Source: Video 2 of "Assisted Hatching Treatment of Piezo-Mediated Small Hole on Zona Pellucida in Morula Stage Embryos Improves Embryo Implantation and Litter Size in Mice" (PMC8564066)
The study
The authors use a piezo-driven micropipette to drill or thin the zona pellucida (ZP) of mouse embryos at the two-cell, four-cell or morula stage. They compare four treatments (small hole 10 µm, large hole 40 µm, small thinned area 40 µm, large thinned area 80 µm) for later development and hatching, and follow one treatment after embryo transfer.

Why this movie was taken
It is the representative demonstration of the large hole (LH) treatment on a two-cell embryo, one of four method videos. Embryos were flushed from the oviducts of superovulated, mated females (CD1 mice were used). Greyscale transmitted-light view, no fluorescent marker, single panel. By the sizes given, the wide pipette (left) should be the holding pipette (outer diameter 80–90 µm) and the thin one (right) the blunt piezo-driven operation pipette (tip about 5 µm). The label "LH = 40 µm" gives the intended hole diameter; it is absent in the first frame and present in the last. Scale bar 50 µm. Frame interval and playback speed are not stated; the methods say each operation was finished within 30 s.

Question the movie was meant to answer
How is the large hole treatment carried out, and what happens to the ZP and the two cells during it?

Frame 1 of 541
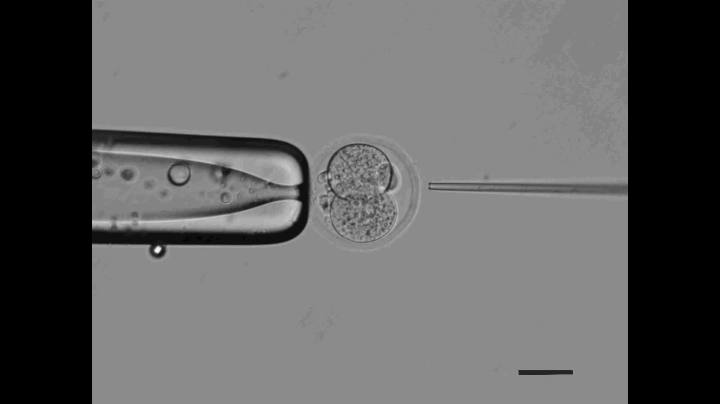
A two-cell mouse embryo sits inside its zona pellucida (ZP), an acellular coat of crosslinked glycoprotein filaments (ZP1–3 in mouse) secreted during oocyte growth. After fertilization the coat hardens against further sperm. It then keeps the still weakly adherent blastomeres together and stops the embryo sticking to the oviduct. Later, the blastocyst normally escapes by expanding against the coat while proteases from the embryo and uterus weaken it. The experiment asks whether a wide mechanical gap can be cut in this coat without harming the cells, so that a later blastocyst could leave more easily.

At the start the embryo appears intact. The ZP forms a continuous pale ring roughly 100 µm across by the scale bar. Both blastomeres are rounded, granular and smooth-edged, meeting at a clear cleavage furrow, as expected well before compaction. Small bodies beside them are probably polar bodies or fragments. The holding pipette steadies the coat on one side. On the opposite side, fluid-filled perivitelline space separates the blastomeres from the ZP, giving the operator a margin for drilling. The blunt operation pipette faces that side but has not touched the coat, so this is the untreated state.

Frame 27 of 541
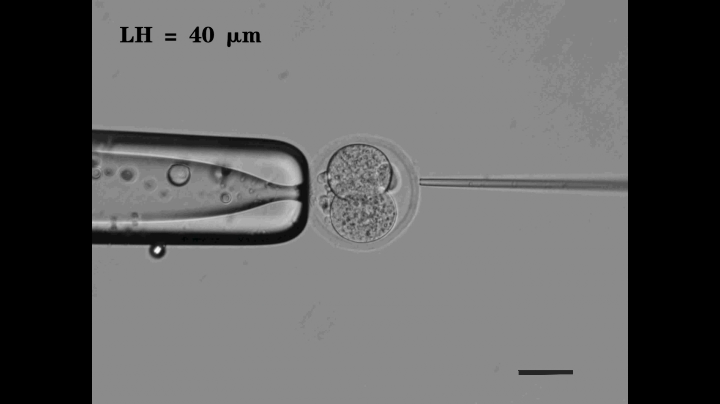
The zona is still whole, but it is now being engaged. The operation pipette has advanced in a slow approach until its blunt tip meets the outer surface of the coat, close to the embryo's equator. The ZP keeps its round outline with no visible dent, so the tip is either just touching or pressing too lightly to strain the glycoprotein mesh. No piezo drilling is evident yet.

Behind the contact point lie the perivitelline space and a small lens-shaped body, probably a polar body, beside one blastomere. That fluid gap should let the tip work through the coat before it reaches a blastomere membrane. Both blastomeres keep their rounded shape, granular cytoplasm and furrow, and the embryo does not shift against the holding pipette, which suggests that little force is reaching the cells.

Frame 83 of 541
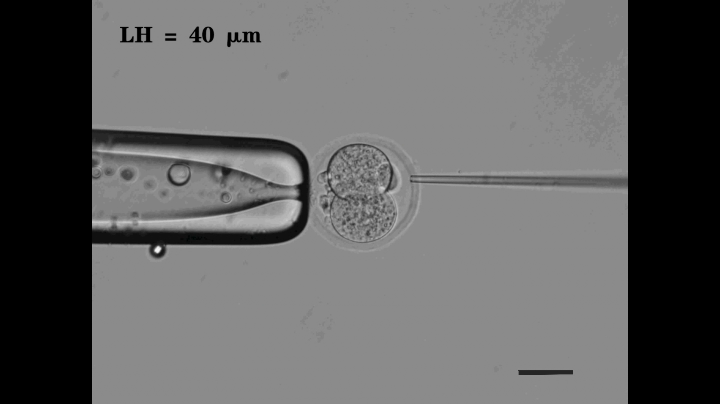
The zona is probably being penetrated at one narrow point. The operation pipette's tip has advanced slowly, with a near-pause midway, by about 9 µm by the scale bar, and now lies across the coat's thickness near its inner surface. The coat does not fold inward or lose its round outline. A blunt tip simply pushed against this elastic glycoprotein mesh would be expected to dent it first, so the lack of a dent fits piezo pulses breaking the matrix locally. The pulses themselves cannot be seen, however, and a tip lying slightly above or below the coat's equator could look similar.

The opening can be no wider than the tip so far, well short of the intended 40 µm gap. Both blastomeres keep their shape and furrow, and the small lens-shaped body has not moved. The remaining perivitelline fluid still separates the tip from the cells, so there is no sign of membrane contact.

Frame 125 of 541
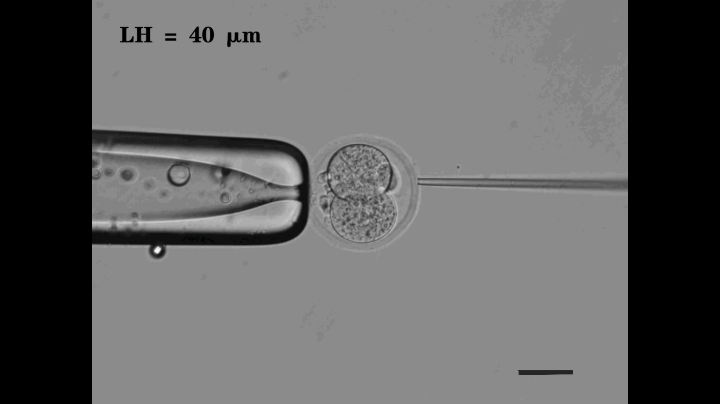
The first pass through the zona appears to be over, and the tip is backing out. The operation pipette went about 2–3 µm deeper, to roughly 10 µm below the coat's outer edge, which is about the full thickness of the coat. It held there for most of the interval, then pulled back about 10 µm over some ten frames. It is now leaving the outer surface while drifting about 3 µm toward the other blastomere. A single pass of a 5 µm tip cannot open 40 µm, so more cuts should follow, but none has been seen.

The zona did not visibly stretch outward as the tip left, and the embryo stayed in place, so the glycoprotein mesh was not gripping the pipette strongly. No gap is clear yet, though the tip has only just uncovered the site. A small crescent-shaped body came into view in the perivitelline space near the furrow as the tip began to withdraw. It may be zona material or loose debris moved by the pipette. Both blastomeres and the lens-shaped body are unchanged, with fluid still between them and the coat.

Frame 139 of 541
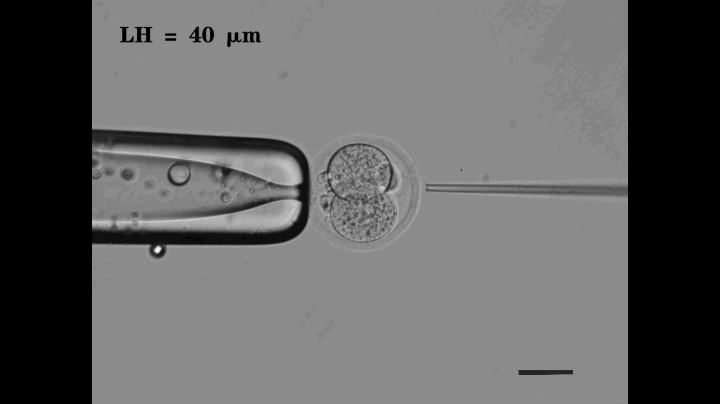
The zona now shows the first cut. With the tip withdrawn to about 5 µm outside the coat, a faint pale slot roughly 8 µm wide crosses the coat where the pipette had lain, interrupting the darker line of its inner margin. This fits local loss of the light-scattering glycoprotein mesh. A faint body, probably dislodged zona material or disturbed debris, also lies in the perivitelline space directly behind the slot, near the lens-shaped body.

The slot does not gape and the coat keeps its round outline. The crosslinked mesh is probably stiff enough to hold its shape around a small cut, especially with no expanding blastocyst pressing from inside. The contrast is weak, so a tunnel through the whole thickness is likely but not proven.

The tip then moved sideways by roughly 5 µm toward the second blastomere, which suggests that neighbouring cuts will be joined into one wide opening, though no second contact has been made. Both blastomeres keep their smooth outlines and furrow, with no sign of lysis or swelling.

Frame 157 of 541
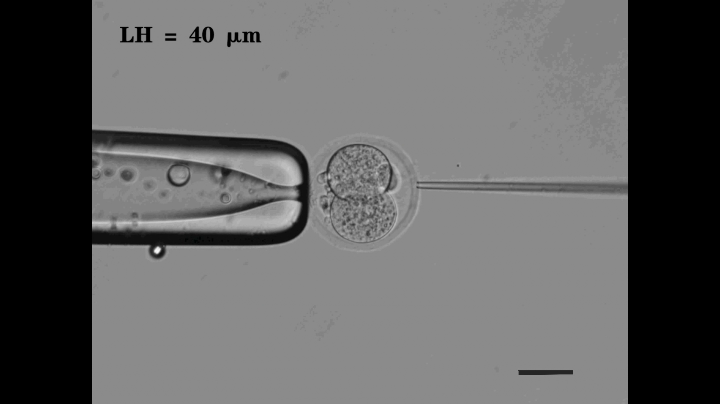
The zona is now being engaged a second time, which supports the idea of one opening built from several passes. The operation pipette returned in a slow, steady advance of about 8–9 µm. It met the outer surface late in the interval, and its tip now overlaps roughly the outer 3 µm of the coat. It also drifted about 2 µm back toward the first blastomere, so it lies about 6 µm from the first track, close to one tip width. The second track should adjoin the first and could merge with it rather than leave a broad bridge of glycoprotein mesh.

The coat keeps its round outline without an inward dent. Local breakage by piezo pulses would fit, but so would light contact or a tip lying just above or below the equator. The pale slot of the first pass remains beside the tip and has not closed. Both blastomeres and the lens-shaped body are unchanged, still separated from the tip by the inner coat and perivitelline fluid.

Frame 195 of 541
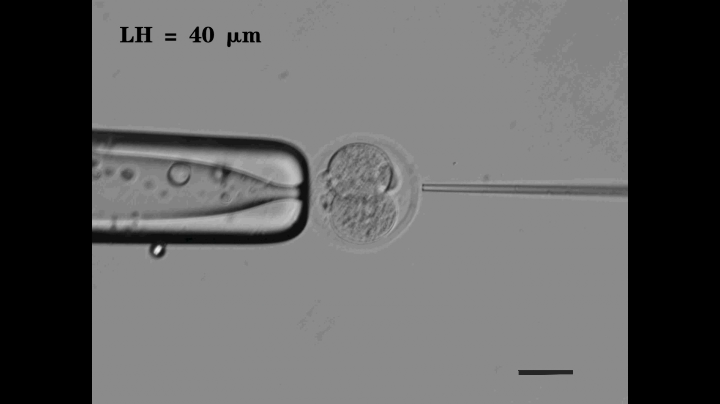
The zona has taken a second cut beside the first. The operation pipette advanced about 8 µm over the first half of the interval and reached about the inner surface of the coat, a depth similar to the first pass and about 5 µm to its side. It then withdrew about 12 µm and now rests just outside the outer surface. During the withdrawal it shifted about 3 µm toward the second blastomere.

Before the image blurs, the first site's pale slot is still open and the altered stretch of coat beside it has lengthened, as expected if neighbouring slots in the glycoprotein mesh are being joined. The coat neither dented nor stretched. Small bodies in the perivitelline space drifted during this pass, so the fluid there was stirred, by the tip, by its vibration or by leakage through the slot.

While the tip was deep, both blastomeres kept their smooth outlines and furrow, with fluid still in front of it. Their granules now look smeared, but the holding pipette blurs too, so this is image quality, not lysis.

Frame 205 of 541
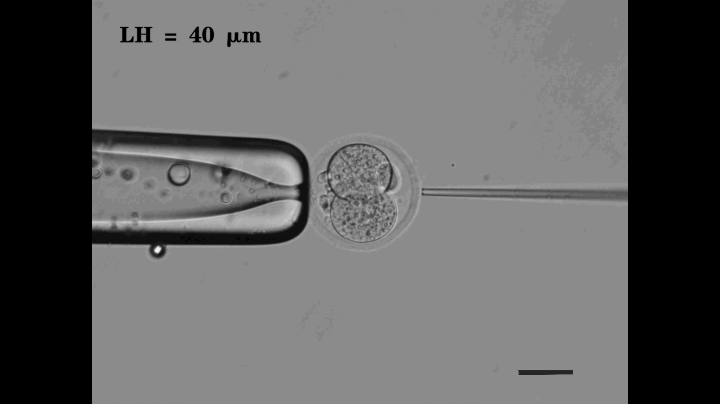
The zona is probably being lined up for a third cut, with no new cutting in this interval. The operation pipette slid about 4 µm toward the second blastomere at the start, then paused just outside the outer surface without advancing. Added to the shift during withdrawal, this puts it about 6–7 µm from the second track, roughly one tip width. A third pass there would adjoin that track more than overlap it, and a strand of glycoprotein mesh could be left between the slots.

The coat did not drag or rotate with the sideways step, so the tip is at most lightly touching it. The two earlier sites form a paler stretch of coat about 12 µm long, with the first slot the clearest. It has neither closed nor gaped.

Both blastomeres again show crisp granules, smooth membranes and a clear furrow, with the lens-shaped body in place. This recovery confirms that the smearing was an imaging effect, and the cells show no sign of injury after two passes.

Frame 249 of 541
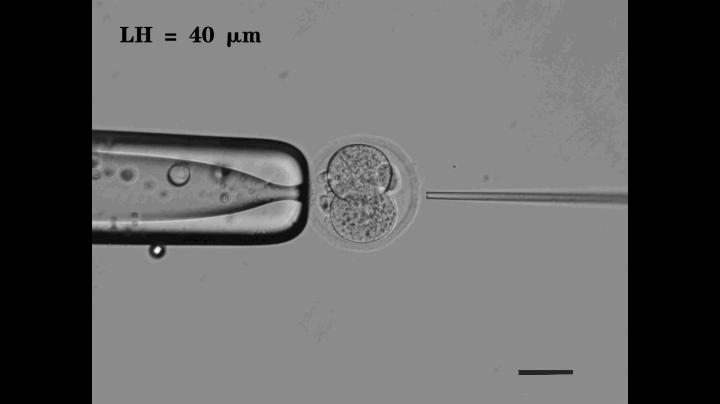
The zona has taken a third cut, continuing the row toward the second blastomere. The operation pipette crept forward, then sped up, advancing about 13 µm in all to about the inner surface of the coat. It then backed out roughly 17 µm and now sits clear of the coat, about one tip width farther toward the second blastomere.

The newly exposed site is paler than before, and the altered stretch of coat has grown from about 12 to about 20 µm. More passes are needed to reach 40 µm. The tip drifted about 1 µm back toward the first blastomere as it advanced, so this track lies about 5 µm from the second. That makes a wide uncut strand between them unlikely. The pale stretch does not gape, and the coat keeps its round outline, so the cut faces stay close to their original position.

Perivitelline fluid still separated the tip from the second blastomere at its deepest point. Both cells keep smooth membranes and a clear furrow, with no sign of lysis.

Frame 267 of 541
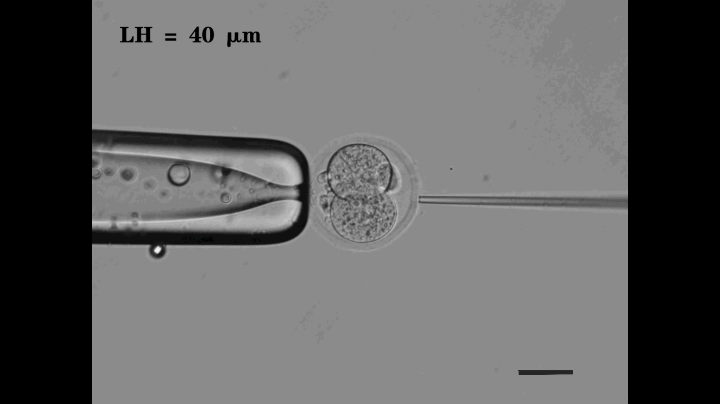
The zona is being engaged at a fourth site, farther along toward the second blastomere. The operation pipette first stepped sideways by about 4 µm while clear of the coat. It then advanced about 7 µm without further drift, slowing as its tip reached the outer surface. Contact looks light: the coat shows no dent and the embryo does not shift, so no fourth cut can be claimed yet.

Added to the shift in the last note, the sideways step puts this site roughly 8 µm from the third track, slightly more than one tip width. If the tip cuts straight in here, it could leave a thin strand of glycoprotein mesh between slots. Such a strand would probably have to be broken later for the row to become one 40 µm opening.

The pale stretch left by the first three passes persists without closing or widening. Both blastomeres keep their smooth membranes and furrow, with the full coat and perivitelline fluid still in front of the tip.

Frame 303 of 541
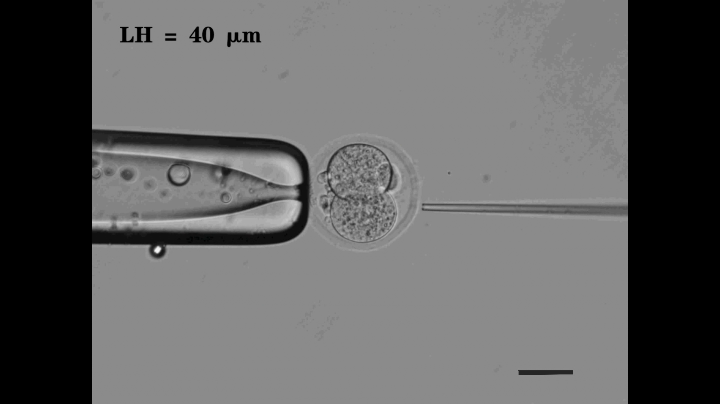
The zona has taken a fourth cut, and the pipette is being lined up for a fifth toward the second blastomere. The operation pipette crept in and then sped up, advancing about 10 µm in all to about the inner surface of the coat. It pulled back roughly 20 µm faster than it had entered, stepped sideways by about 7–8 µm, and returned to a few micrometres outside the coat.

The fourth track lies about 7.5 µm from the third, the widest spacing so far. Any remaining strand of glycoprotein mesh should be thin, because the tip is nearly that wide. With the tip withdrawn, the pale stretch of coat has grown to about 28 µm, well past half the intended opening, and it still does not gape.

More small specks now lie in the perivitelline space behind the cuts. They could be fragments of zona pushed inward, or existing debris stirred into view. Perivitelline fluid still separated the deepest tip position from the second blastomere, and both cells keep smooth membranes and their furrow, with no sign of lysis.

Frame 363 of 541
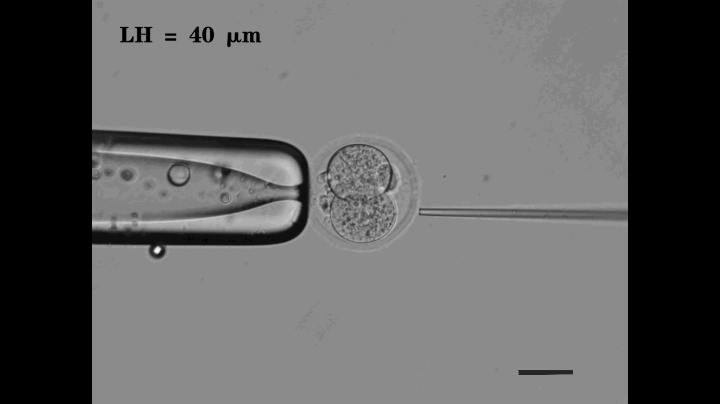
The zona has taken a fifth cut, and the pipette is now set up beside it for a sixth. The tip slowed around the outer part of the coat, then sped up and slowed again, advancing about 15 µm in all to the inner surface or slightly into the perivitelline space. A hesitation followed by passage without a dent fits piezo pulses breaking the glycoprotein mesh, though the pulses are not visible.

It then pulled back about 17 µm much faster and shifted 5–6 µm toward the second blastomere. This is about one tip width, so the sixth track should adjoin the fifth. With the tip out, the pale stretch of coat has lengthened to about 34 µm, nearing the intended 40 µm.

The coat keeps its round outline and the pale stretch does not gape. Specks behind the row in the perivitelline space were stirred again while the tip was deep. The second blastomere stayed several micrometres from the tip at its deepest, and both cells remain smooth-edged, with no sign of lysis.

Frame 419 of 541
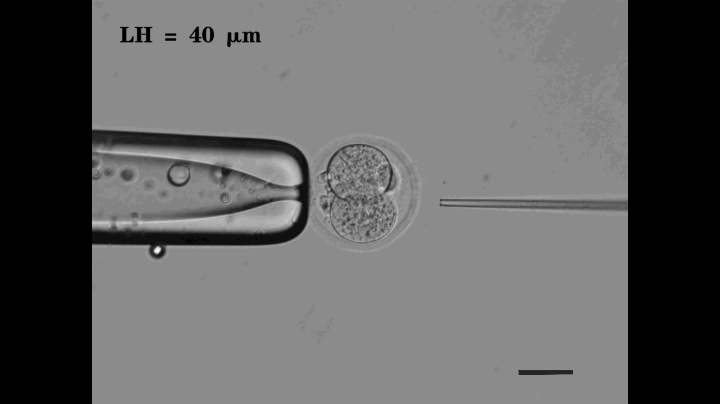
The zona has taken a sixth cut, and the operation pipette is now held well back, level with an earlier part of the row. After a short pause just outside the surface, the tip advanced to the inner surface of the coat or slightly beyond, about 15 µm in all with little sideways drift. It then pulled back about 34 µm, much faster than it had entered. Only then did it shift about 8–9 µm back toward the first blastomere, which places it between the levels of the fourth and fifth tracks.

The operator may be returning to cut or clear strands of glycoprotein mesh left between slots, although simple repositioning would look the same so far. The pale stretch of coat now measures about 37 µm, close to the intended 40 µm. It runs without a broad dark break, which fits slots that nearly touch.

The coat shows no dent and does not gape. The second blastomere stayed several micrometres from the deepest tip position, and both cells keep smooth membranes and their furrow.

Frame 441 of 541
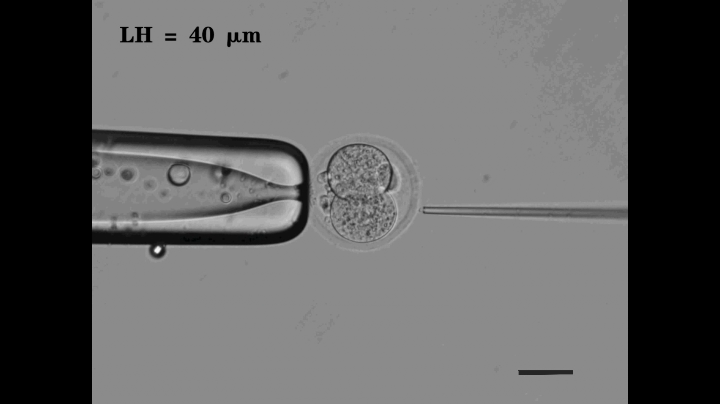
The zona was not cut in this interval, and the pipette is coming back to the end of the row. The tip stayed still for most of the time, then advanced about 15 µm quickly and shifted about 7–8 µm toward the second blastomere. It is still closing and lies about 6 µm from the coat. It is now roughly level with the sixth track, so it may deepen that slot or extend the row. The backward step was therefore repositioning, not a return to clear strands between earlier slots.

While the tip was still, a tiny particle swept around from its side to the front, then moved away to the coat's outer surface. Fluid expelled from the tip could do this by drawing in liquid from the sides and pushing it forward. The particle had earlier drifted free from beside the pipette shaft during the first pass, so it is more likely loose debris than a scrap of cut zona.

The pale drilled stretch of the coat is unchanged, and both blastomeres keep smooth membranes and their furrow.

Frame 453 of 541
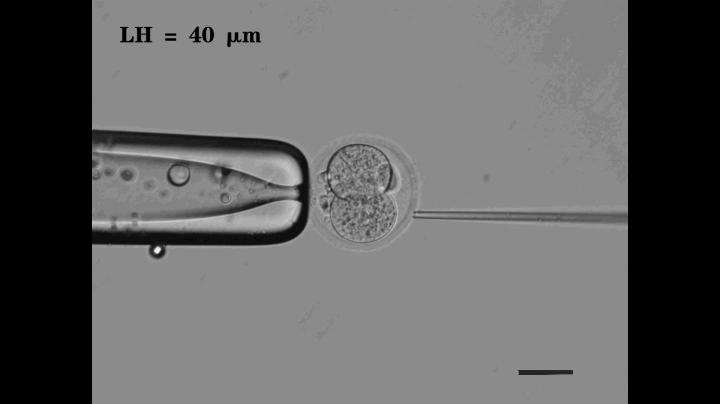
The zona is now being engaged at a seventh site, so the row is being extended rather than the sixth slot simply deepened. The operation pipette moved sideways by about 4 µm toward the second blastomere as it closed on the coat. It advanced about 8–9 µm in all, mostly in one quick step midway, and then almost stopped with its tip at the outer couple of micrometres of the coat. The offset from the sixth track is only about 3–4 µm, roughly half a tip width, so a cut here should overlap that slot without leaving a strand of glycoprotein mesh.

The stall at the surface fits the intact matrix resisting a blunt tip until piezo pulses break it, but the operator may simply have paused. The coat is not dented and the embryo has not shifted, so the load is small and no seventh cut can be claimed. The tip has run up over or under the tiny particle, which stays at the coat's surface.

The tip is now level with the middle of the second blastomere. The inner coat and perivitelline fluid still separate them, and both cells look unharmed.

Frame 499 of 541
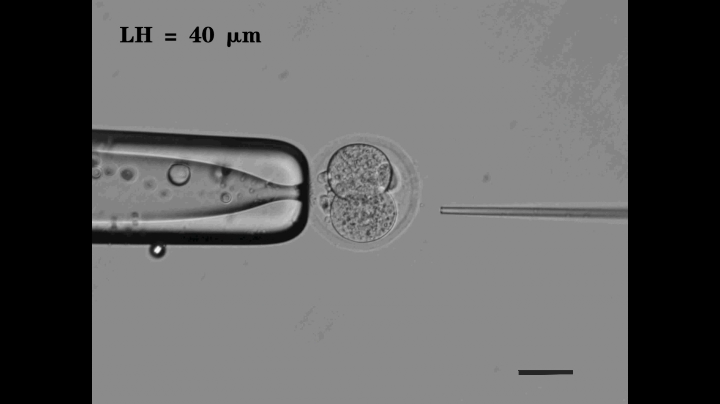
The zona has taken a seventh cut, which brings the row to about the intended width. The operation pipette crept in by about 8 µm over most of the interval, to about the inner surface of the coat. It then jumped back almost 40 µm between two successive frames, a very quick retreat or a short cut in the film, eased forward again and moved about 4–5 µm toward the first blastomere. The slow entry, with no dent or shift of the embryo, fits piezo pulses breaking the glycoprotein mesh step by step, though the pulses remain unseen.

With the tip well clear, the altered, paler stretch of coat measures about 39 µm, matching the 40 µm target. It does not gape, so the joining of every slot into one free opening is not confirmed. A tiny particle lies against the outside of the drilled stretch. It is probably the one the tip had covered, since it is in nearly the same place.

Perivitelline fluid separated the tip from the second blastomere throughout. Both cells remain rounded and smooth-edged, with no visible sign of lysis.

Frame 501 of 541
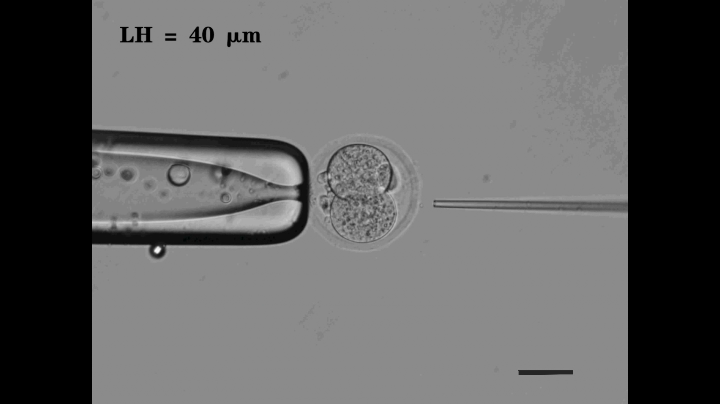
The zona was not cut in this brief interval. The operation pipette is moving back along the drilled row without touching the coat. Its tip advanced about 6 µm and shifted a further 6 µm or so toward the first blastomere, leaving it still roughly 14 µm outside the coat. Together with the shift in the last note, it is now well over one tip width back from the seventh track, roughly level with the fifth and not far from the cleavage furrow.

The operator may be returning to break strands of glycoprotein mesh left between slots, or to test whether the slots have joined. An earlier backward step turned out to be only repositioning, so contact is needed to decide.

The tiny particle just outside the coat did not move as the tip approached, so there is no sign of strong flow from the pipette; it may be stuck to the zona. The pale drilled stretch keeps its length without gaping, and both blastomeres remain unchanged.

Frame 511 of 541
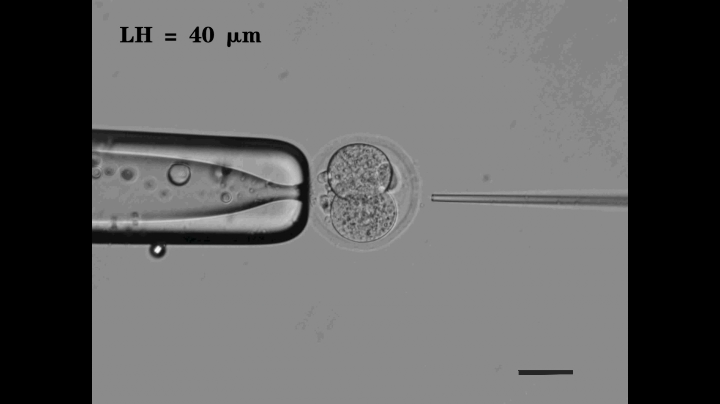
The zona was again left uncut, as the operation pipette travelled further back along the drilled row without touching the coat. Its tip moved about 5–6 µm toward the first blastomere, mostly early in the interval, then almost stopped roughly 10 µm outside the coat. It now lies roughly level with the fourth track and close to the level of the cleavage furrow.

The wide spacing between the third and fourth tracks, where a thin strand of glycoprotein mesh was most likely to remain, is just beyond this point. The operator could be lining up to break that strand or to probe the opening, but the tip advanced only 1–2 µm, so this may still be repositioning.

The drilled stretch of zona stays paler than the untouched coat on either side and does not gape, and the tiny particle beside it stays in place. Both blastomeres remain rounded, with their furrow and no sign of lysis; slight differences in how sharp their edges look are probably focus or compression.

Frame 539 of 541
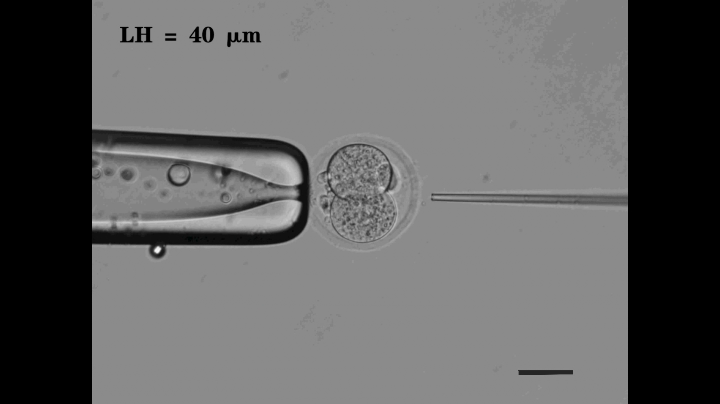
The zona was not cut or probed again, so the drilling appears to have ended with the seventh pass. The operation pipette stayed almost still, about 10 µm outside the coat and near the level of the cleavage furrow. The earlier suggestion that it was lining up to break a remaining strand is therefore not supported.

The treated zona is left with a paler stretch about 39 µm long, facing both blastomeres across the perivitelline space. This is faint but lasting evidence of altered or lost mesh at the drilled sites. The coat still holds its round outline and the stretch does not gape, so a free 40 µm opening remains likely rather than seen. A stiff crosslinked mesh with no blastocyst pressing on it, or intact coat above and below the cuts, could explain this.

The tiny particle beside the coat has drifted 2–3 µm outward, which weakens the idea that it is stuck there. Both blastomeres keep smooth membranes, granular cytoplasm and their furrow. This argues against immediate lysis, but later development and hatching cannot be judged here.

